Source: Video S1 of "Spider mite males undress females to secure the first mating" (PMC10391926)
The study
The authors place single premature Tetranychus urticae females on bean leaf discs, either with a male guarding them or without males, and observe the moult to adult (ecdysis). Males of this species wait by premature females before mating.

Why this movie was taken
It is an example of the guarded treatment. One female in the quiescent stage before adulthood (teleiochrysalis) is filmed with one guarding male; other males had been removed. Filmed with a digital microscope (Leica DMS1000) in plain light, with no fluorescent markers; the green background is the bean leaf. Females look silvery from about 2 h before ecdysis until ecdysis, because air fills the gap between old and new skin. The authors take a cross-line in the middle of the female's back as the start of ecdysis (cracking of the old skin, the exuvia). The genital opening is on the female's underside, towards the rear. Single panel; no clock or scale bar is visible in the two frames checked, and playback speed is not stated. Many frames are repeats.

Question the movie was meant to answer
What do the male and the female each do around the female's moult, and how does the moult proceed?

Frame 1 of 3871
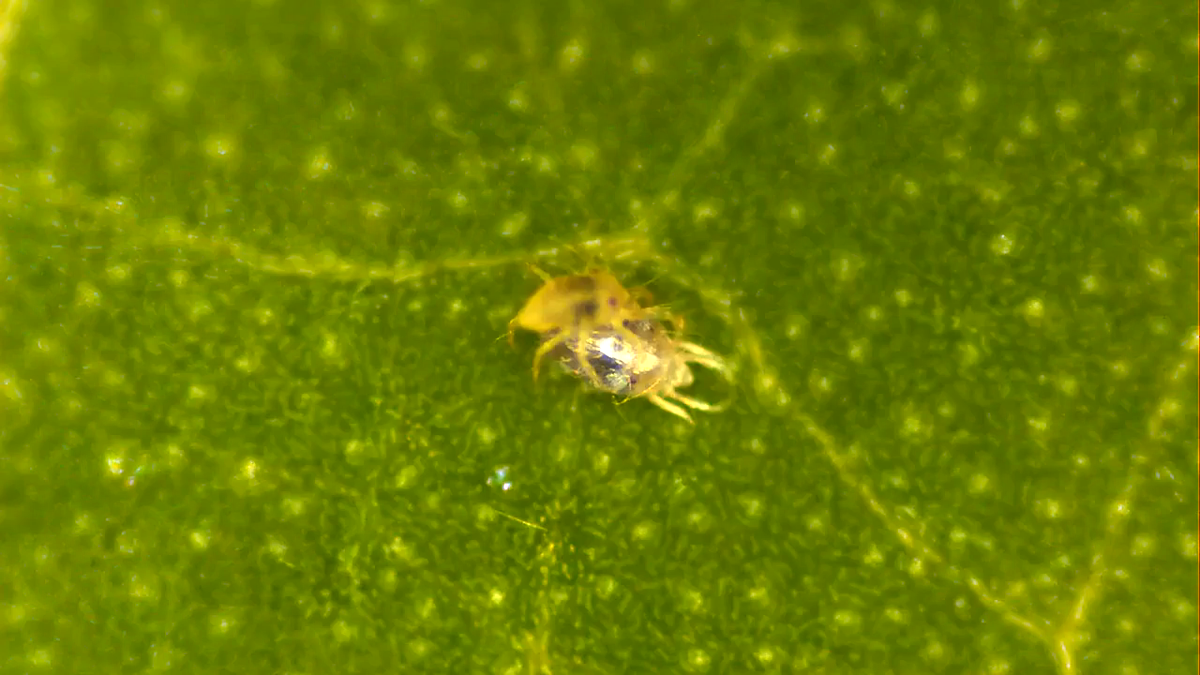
The female is a pharate adult: inside her last juvenile skin she has already built the adult cuticle, and air now fills the gap between the two. That air layer reflects light, so her back shines like silver, which places her within about two hours of ecdysis. She is in the immobile teleiochrysalis posture, her pale forelegs stretched stiffly ahead of her. No cross-line is evident on the part of her back left uncovered, so the old skin has probably not begun to crack.

The male, smaller and amber with a red eye and a tapering rear, sits against her flank and partly over her back, with his legs draped across her and his head pointing the same way as hers. This is precopulatory guarding. In this species the first mating generally fertilises most or all of a female's eggs, so a male gains by being present when she emerges. Known work points to female odour and contact cues in holding him there, though nothing here shows them.

To emerge, she must split the exuvia across the middle and free both halves of her body. Her genital opening lies underneath, toward the rear, so he can mate only once that part is accessible. The movie can show whether he merely waits or acts during the moult, and whether her shedding suits his access.

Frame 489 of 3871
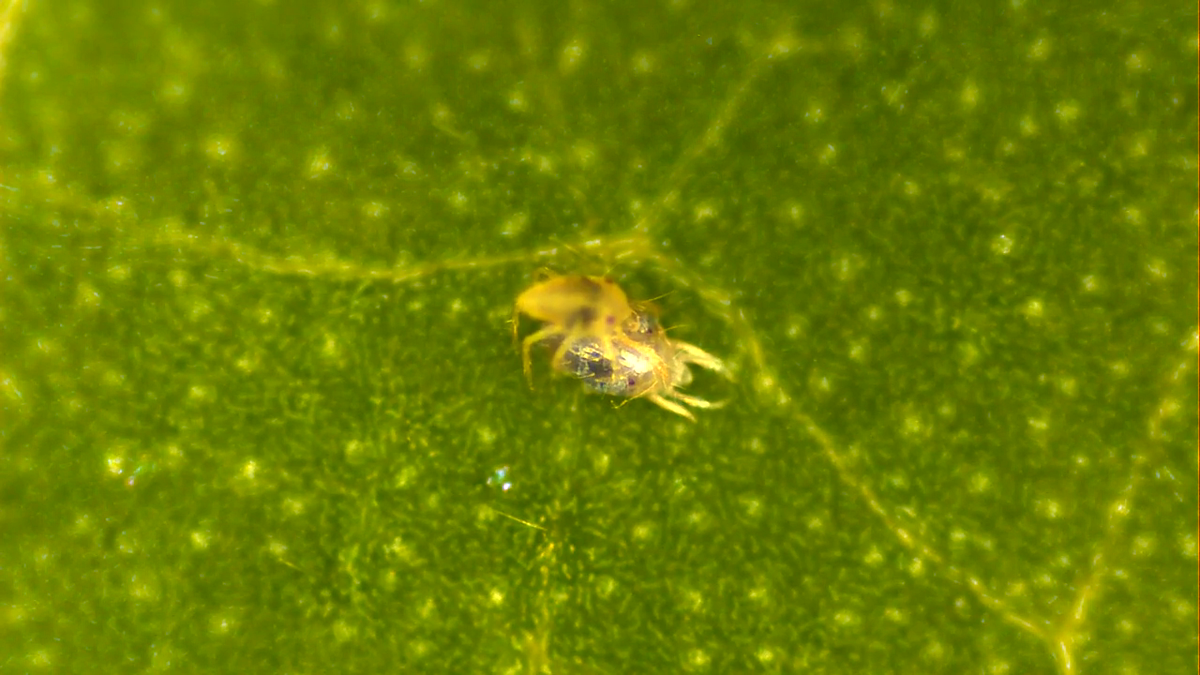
The male is still guarding, but he is not simply resting: he keeps working his forelegs over a female who does not move. They first arch beside her head end on his own, vein-side flank, changing position again and again, then come down across the front of her back as his front end swings over her. Mites have no antennae and carry touch and taste hairs on their forelegs and palps, so he is probably checking her surface as well as keeping his grip. Guarding males of this species are also reported to drum the female's back with their forelegs before the skin cracks; this repeated shifting could be that, but separate taps cannot be resolved here. The foreleg activity settles late in the interval.

The female's forelegs stay rigid in the same place, and her back is still silvery, so the air layer persists and she remains pharate. The silver looks patchier once his forelegs lie across her, which fits his legs shading or pressing the loose old skin better than air being lost. No cross-line shows on the exposed back, so ecdysis has not visibly begun.

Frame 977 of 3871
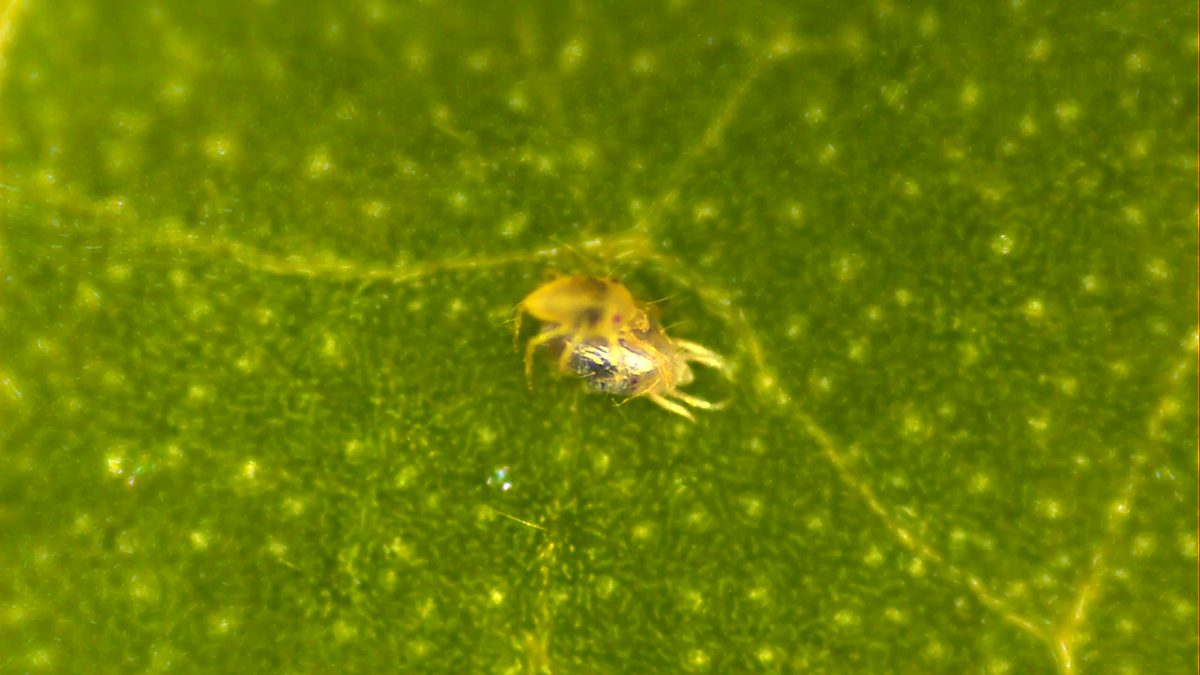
The male holds his guarding station through this interval: his body stays against the female's flank and over the edge of her back, hind legs braced, head still pointing the same way as hers. His one clear act is small. Partway through, he draws a foreleg in beside his head, near her front end, and keeps it about there. That looks like a change of grip or a brief touch, not an attempt to open the skin.

The female is still pharate. Her forelegs do not shift, and her back remains silvery with no convincing cross-line. The pattern within the silver does change, with the dark patch on her rear back becoming more broken by bright streaks by the end. The loose old skin is probably flexing over the air layer, either under his legs or because the adult inside is beginning to move; the frames cannot tell which. Ecdysis has not visibly started.

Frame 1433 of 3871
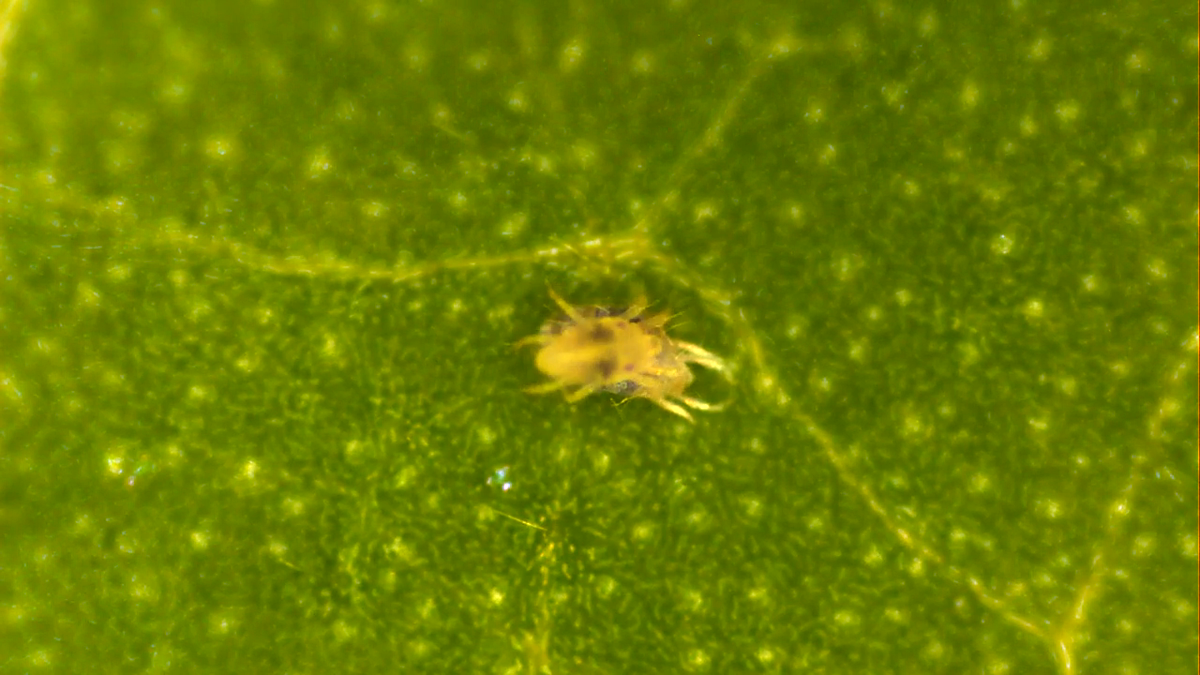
The male switches from guarding at the female's side to mounting her. He stays against her flank for most of the interval, leans further across her front back late on, and by the end lies lengthwise along her midline, legs spread down both sides and head still pointing with hers. He may be responding to a change in her contact or odour cues as ecdysis nears, or simply taking a better guarding position; the frames do not show the trigger. This is not evidence of mating, since her genital opening is underneath and she is still in her old skin.

Before he mounts, the long bright streaks on her back break into patches and the rear darkens, although he has barely moved. That makes his shading a weaker explanation and slight movement of the adult or loose skin more likely, though unproven. Her forelegs stay rigid. His body now hides the middle of her back, so a cross-line there could go unseen.

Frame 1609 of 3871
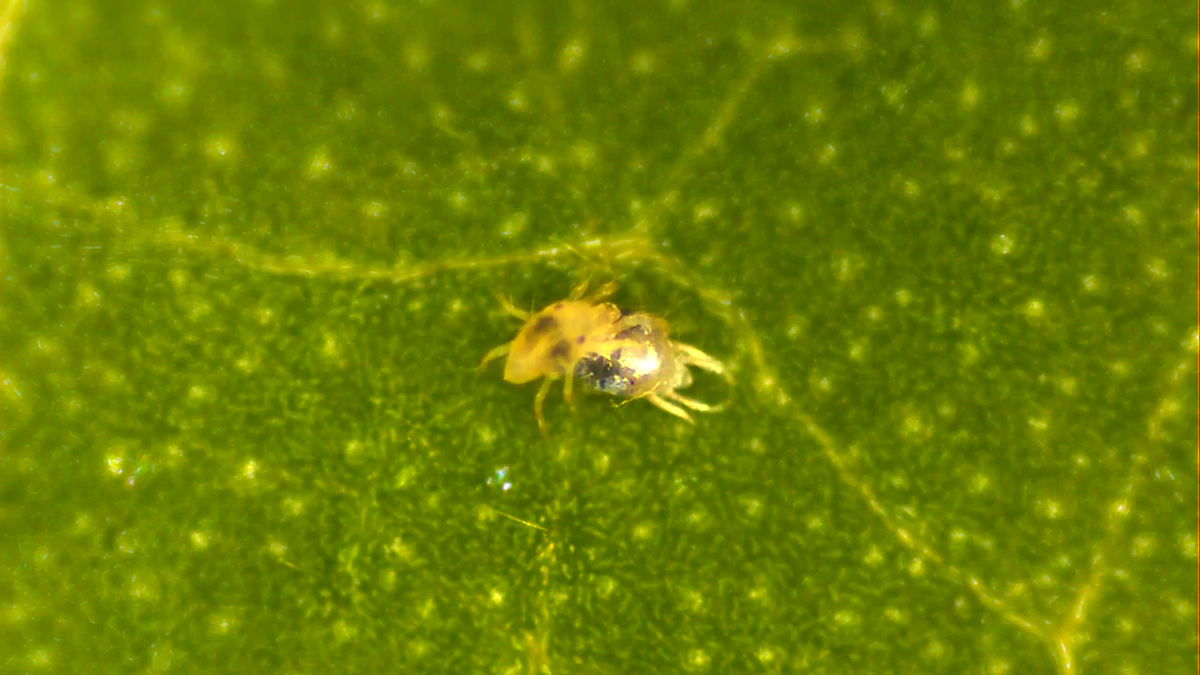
The male gives up his lengthwise mount and works backward over the female, ending slantwise across her rear. He first swings his tapering rear toward the flank away from the vein while his head stays over her front. He then draws his front end back, leaving her front back uncovered, with his head over her vein-side flank and a foreleg apparently still laid across her. The mount was therefore a brief posture within guarding. He may be sampling contact cues along her back or moving toward the end where her genital opening lies, but the frames do not show which, and nothing indicates mating.

The female remains pharate, with her forelegs rigid and splayed as before. Her uncovered front back shines strongly, so air still separates the two skins there. Dark and bright patches extend toward mid-back, but they do not form a clear cross-line. Cracking is not yet evident, although his body and leg still hide part of the place where it would begin.

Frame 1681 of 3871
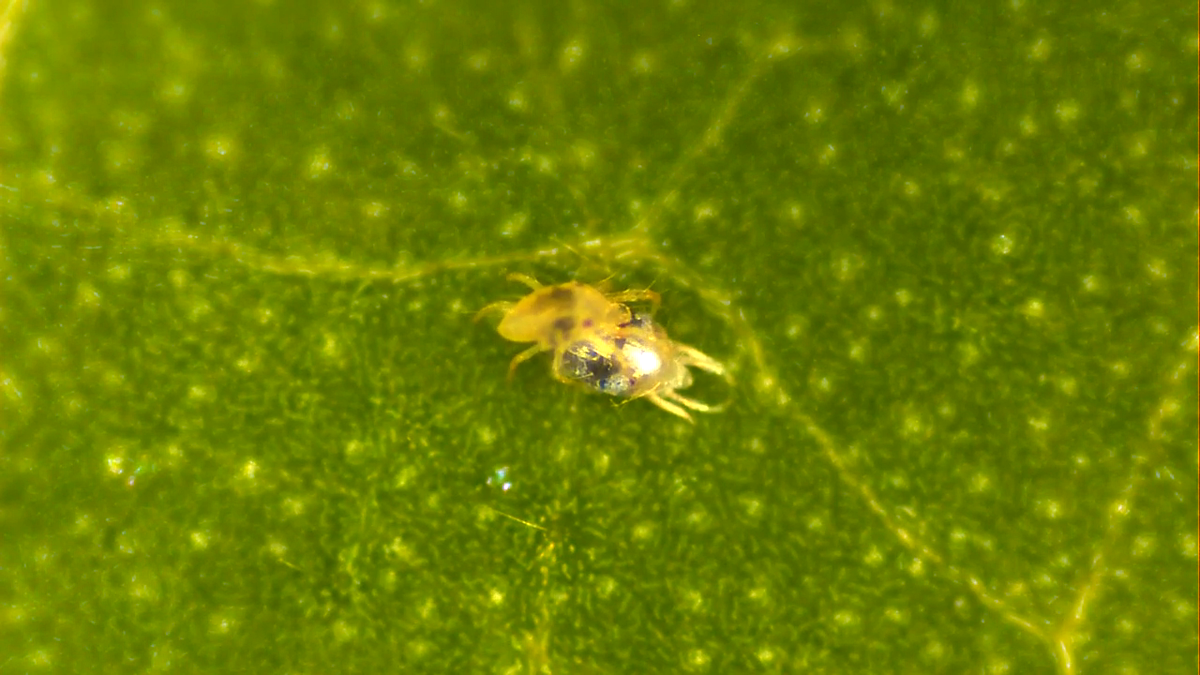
The male shifts from lying slantwise across the female's rear to a station along her rear flank, on the side nearest the leaf vein, without breaking contact. He first reaches a foreleg forward along that flank. He then repositions the legs on his other side and swings his tapering rear round, bringing his body closer to her long axis. This uncovers much of her rear back, while his head stays against her and still points roughly with hers. He is probably re-seating his guarding hold. He is not bent under her rear, so this is not copulation, and he does not visibly pull at her skin.

The female still looks pharate: her forelegs keep their splayed pose, and her exposed back shines over the air layer, brightest in front and darker and streaked behind. As his leg shifts, a small dark patch shows at mid-back beside his mouthparts, with a fairly straight front edge against the bright front skin. It could be an early crack, or dark gut seen where the air layer is thin. A pale band crossing near it is probably his foreleg. The start of cracking cannot be called yet.

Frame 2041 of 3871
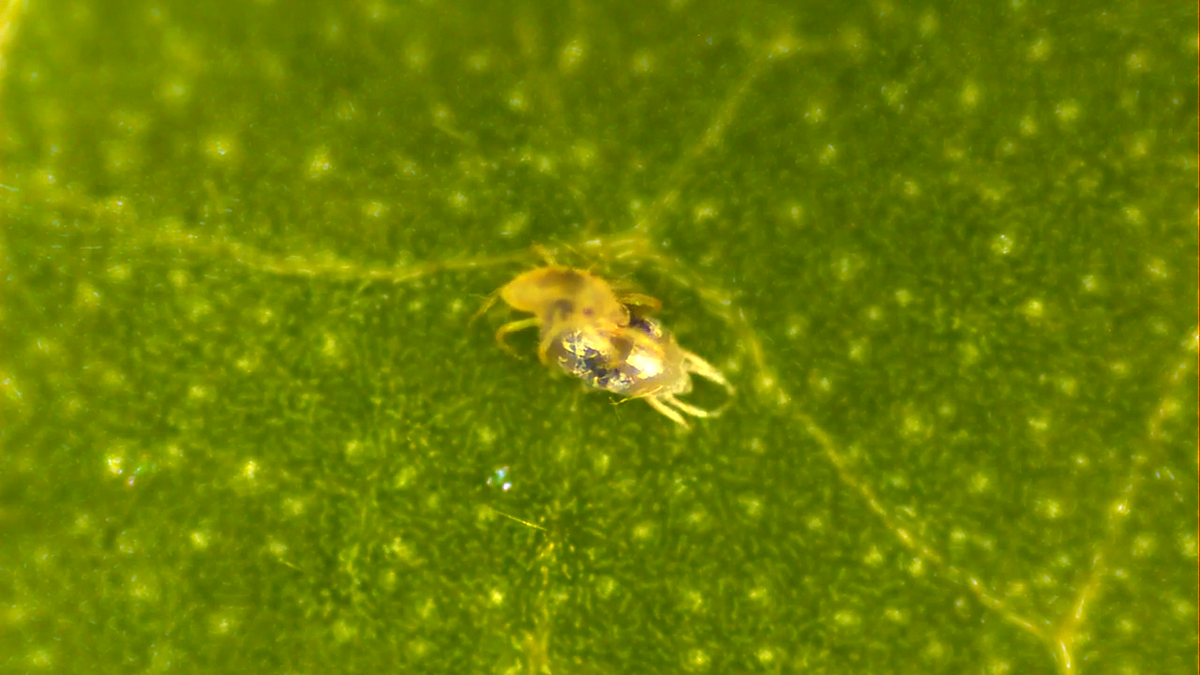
The female's old skin has probably cracked across mid-back by the end of this interval, which marks the start of ecdysis. Behind the brilliant front skin, a brown patch is bounded by a sharp, straight edge running across her back. It shows in glimpses between the male's leg movements, becomes distinct in the later part and then widens slightly as the silver edge shifts toward her head. A shadow from his leg would move with the leg, but this edge keeps its place as his legs pass over it. The brown is best read as adult cuticle with no air layer over it. The exact moment is uncertain because he covers part of the line. Her forelegs stay rigid in their old sheaths, and both front and rear skins still carry silver.

The male stays at her rear flank, hind legs braced, with his mouthparts beside the rear margin of the brown patch. A foreleg passes repeatedly over her mid and front back as an amber, sometimes blurred strip, and her front silver dulls while it lies there and returns when it lifts, so those changes are his leg covering the skin rather than air being lost. This looks like the foreleg drumming reported for guarding males, and may stimulate her to bulge and split the skin, but the order of events in one pair cannot show that. He does not visibly lift the exuvia.

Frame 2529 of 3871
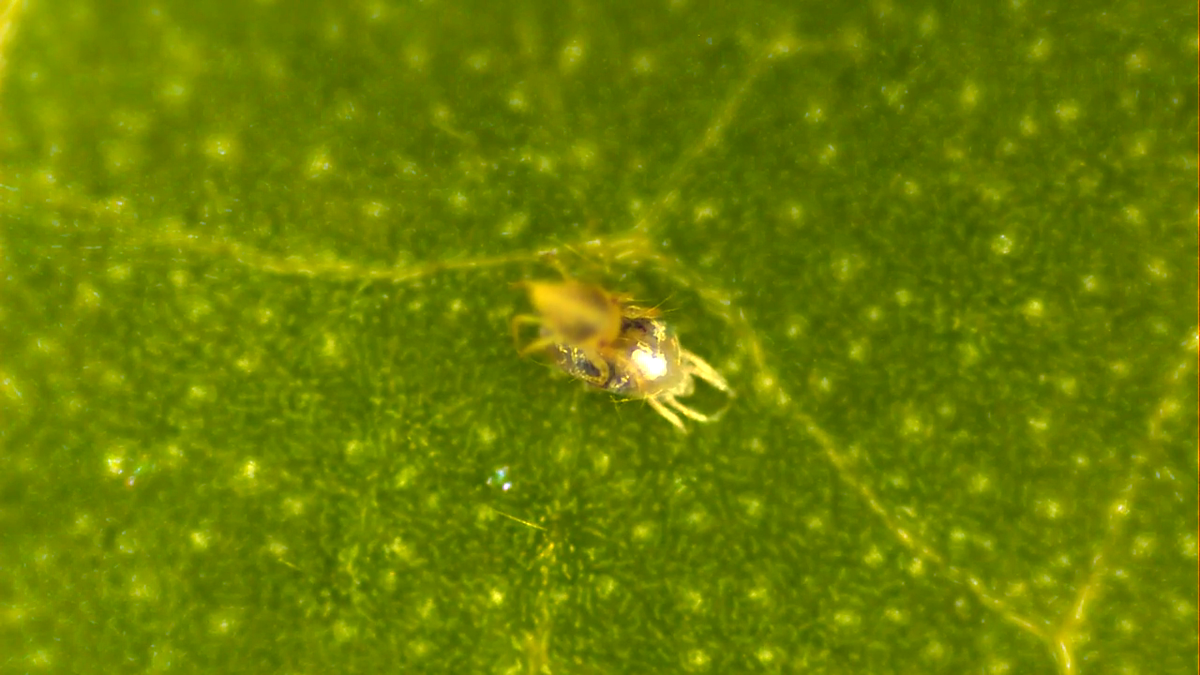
Ecdysis advances as the split across the female's mid-back opens into a broad gap, and the male takes a head-down posture with his mouthparts at its rear margin. The front skin keeps a squared-off, silvery rear edge, and the brown, air-free band between it and his head grows clearly wider in the first half of the interval. Part of that is his head drawing back, but the front edge also shifts slightly toward her head. A dark red spot, probably one of her eyes, becomes visible in the exposed strip on her vein side. Silver remains on her rear flank, so the rear skin is still on, and her forelegs stay rigid in their sheaths.

The male first pivots from her rear flank so that his body points along hers, with one foreleg laid across the gap. He then gradually raises his tapering rear: his body looks shorter and blurs while her back and the leaf stay sharp, as expected if he is tilting up out of focus. His head edges forward over the gap again, and by the end his foreleg is bent closer to it. With his mouthparts at the edge of the rear skin, he may be gripping it or levering against it; no lifted skin can be seen in front of his head to decide this.

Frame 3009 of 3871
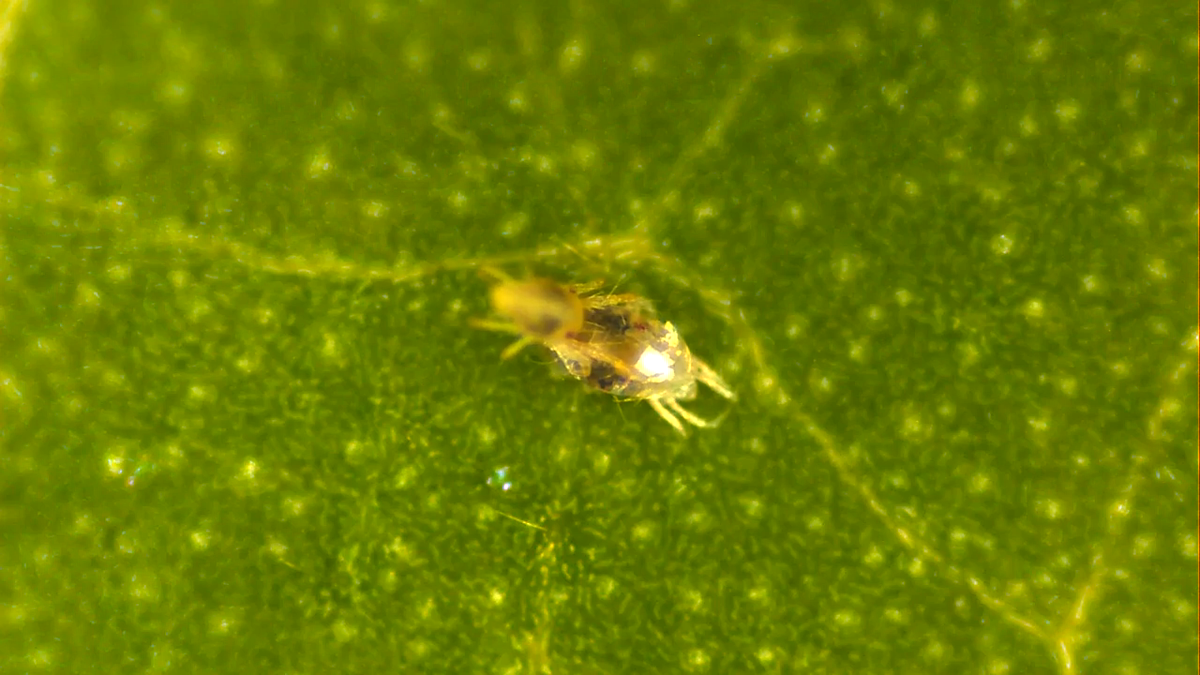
The male starts to draw back from the split and the female's rear skin loosens with him, so the rear half of the exuvia is now coming off. On her flank away from the vein, the silvery rear skin lifts into a loose, folded flap with a rounded front edge. Partway through, it shifts abruptly and its silver bunches closer to his head. More brown, air-free back then shows between this flap and the sharp, ragged edge of the front skin, with dark gut contents beneath and a red spot, probably her eye, just behind that edge.

The male keeps his head against her, rear still tilted up, and hind legs braced behind. He slides back gradually, then takes a larger step at the end. An amber strip laid forward over the gap is probably his foreleg. The loosened flap lying beside his head as he backs up fits pulling the rear exuvia with his mouthparts, and guarding males are reported to help females moult (PMC7203586). His grip itself is hidden, and she could also be working the skin loose by swelling or pushing. The front skin stays silvery and its leg sheaths hardly move until the last part, when they begin to creep forward, so that half has not been shed.

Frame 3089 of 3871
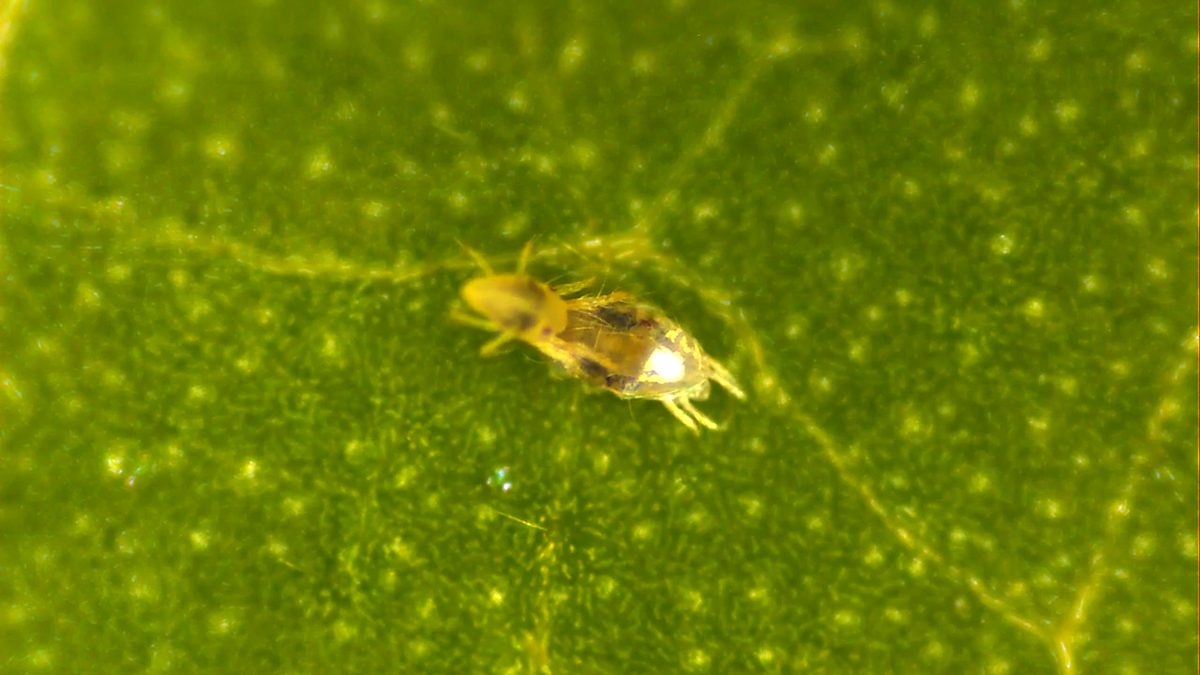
Ecdysis is advancing: the gap across the female's back lengthens as the male draws further toward her rear and the rear skin goes with him. The silvery flap on her flank away from the vein slides back beside his head, loses most of its silver and is nearly gone from that flank by the end. He backs up in small steps, with the largest at the end. Dull brown adult back now lies bare between him and the silvery front skin, with dark gut contents on both sides and long fine lines, probably her adult bristles, standing free of the old skin.

The front skin still covers her head end and legs, but it creeps forward in small steps, and its vein-side leg sheaths reach further from her body than before. It moves the opposite way to the male, so he is not simply dragging her whole body back. The two skins are being parted: he is probably drawing the rear one off while she pushes or lengthens forward as she is released. The flap's movement with his head makes active stripping the better reading, although his mouthparts remain hidden. He is not beneath her, so there is no copulation yet.

